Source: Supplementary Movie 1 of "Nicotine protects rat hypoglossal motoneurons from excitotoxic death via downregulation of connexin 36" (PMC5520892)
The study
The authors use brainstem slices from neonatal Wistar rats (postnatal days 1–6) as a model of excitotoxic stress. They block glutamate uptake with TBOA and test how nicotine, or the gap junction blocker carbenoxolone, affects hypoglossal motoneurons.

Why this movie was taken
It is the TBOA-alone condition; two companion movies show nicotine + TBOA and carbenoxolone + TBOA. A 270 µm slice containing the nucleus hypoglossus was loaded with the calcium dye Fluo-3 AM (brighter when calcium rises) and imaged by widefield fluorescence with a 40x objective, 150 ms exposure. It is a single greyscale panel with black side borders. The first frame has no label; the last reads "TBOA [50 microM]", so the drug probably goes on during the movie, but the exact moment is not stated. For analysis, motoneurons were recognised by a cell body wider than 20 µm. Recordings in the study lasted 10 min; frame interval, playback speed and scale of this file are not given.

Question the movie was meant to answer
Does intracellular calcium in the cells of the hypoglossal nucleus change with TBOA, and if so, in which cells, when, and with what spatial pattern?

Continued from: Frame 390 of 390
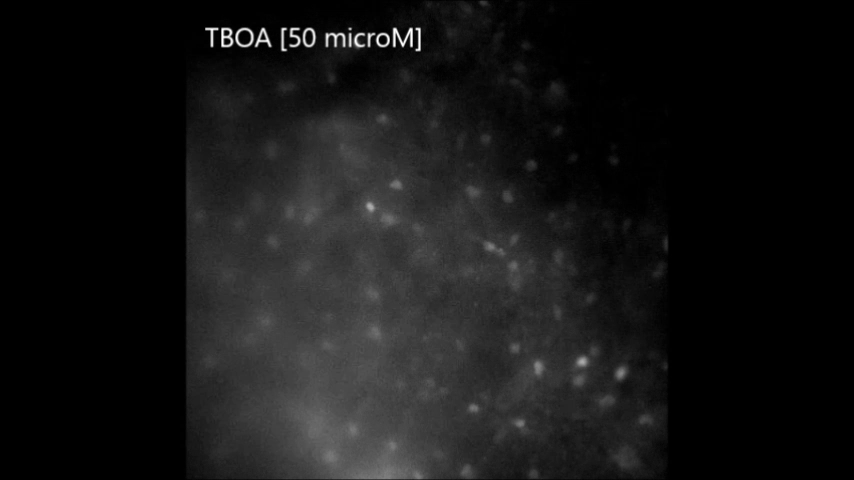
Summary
In the hypoglossal nucleus, glutamate excites motoneurons, while mainly astrocytic transporters limit how long it acts. TBOA blocks these transporters, so lingering glutamate could load cells with calcium. No frame interval is given, so times are frame numbers.

From frames 1 to 30, Fluo-3 rose everywhere together, probably through fade-in or lamp change. The TBOA label appears at frame 24. At first single small somata rose and recovered, far apart. Between frames 151 and 200 four somata of the sparser tissue became active in turn. From about frame 195 to 265 new rises came about five times more often and involved cells across the field, around 30 of them between frames 200 and 249. The rate then fell.

Many recruited cells did not recover. Allowing for the shared dimming, 27 of 32 cells active in the surge still kept more than half of their rise around frames 330 to 355. Others oscillated. The late dimming fits bleaching or lamp drift. No motoneuron-wide rise was visible.

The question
The movie answers this partly. Calcium changes under the TBOA label, in about 50 of some 240 measured bright spots, nearly all compact. Activity is sparse and local early, then widespread from about frame 195, more often outside the hazy cell group than within it. Cells share this period but hardly a beat: correlation in time is weak, though above chance. In the surge, cells on the side of the first cluster tended to start earlier, but there was no clear front.

It does not show whether motoneurons respond. Without a scale, the 20 µm criterion cannot be applied. One broader soma rose and fell between about frames 310 and 365, and rounded dark patches that may be large unloaded somata never brightened. The delayed surge fits glutamate building up, and the companion movies with nicotine or carbenoxolone show no comparable surge. Those are other slices, one each, dimmer or noisier, and this baseline is short and unstable, so neither TBOA nor protection by the drugs is proven here.

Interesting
First, many small cells across the field start within about 70 frames, long after the label. Glutamate could pass a threshold everywhere, or astrocytes could recruit one another. I am fairly sure of the surge, unsure of its cause. Vehicle recordings, a long baseline, a glutamate sensor and glutamate receptor blockers would separate these.

Second, some cells gain calcium and keep it, while others cycle: one small soma peaked near frames 182, 246, 272 and 285, and its bright partner then rose by about a third and stayed high. This could be store cycling that gives way to maintained entry. I am fairly sure of the timing, unsure of cell type. An astrocyte marker, store depletion, tetrodotoxin, washout and a death marker would help.

Third, four nearby small somata become active in rough order of distance (frames 151–200), suggesting slow spread through gap junctions, ATP or glutamate. My confidence is low because intervening cells do not clearly respond. Repeated recordings should be compared with shuffled timings, then with carbenoxolone, purinergic blockers and glutamate receptor blockers.

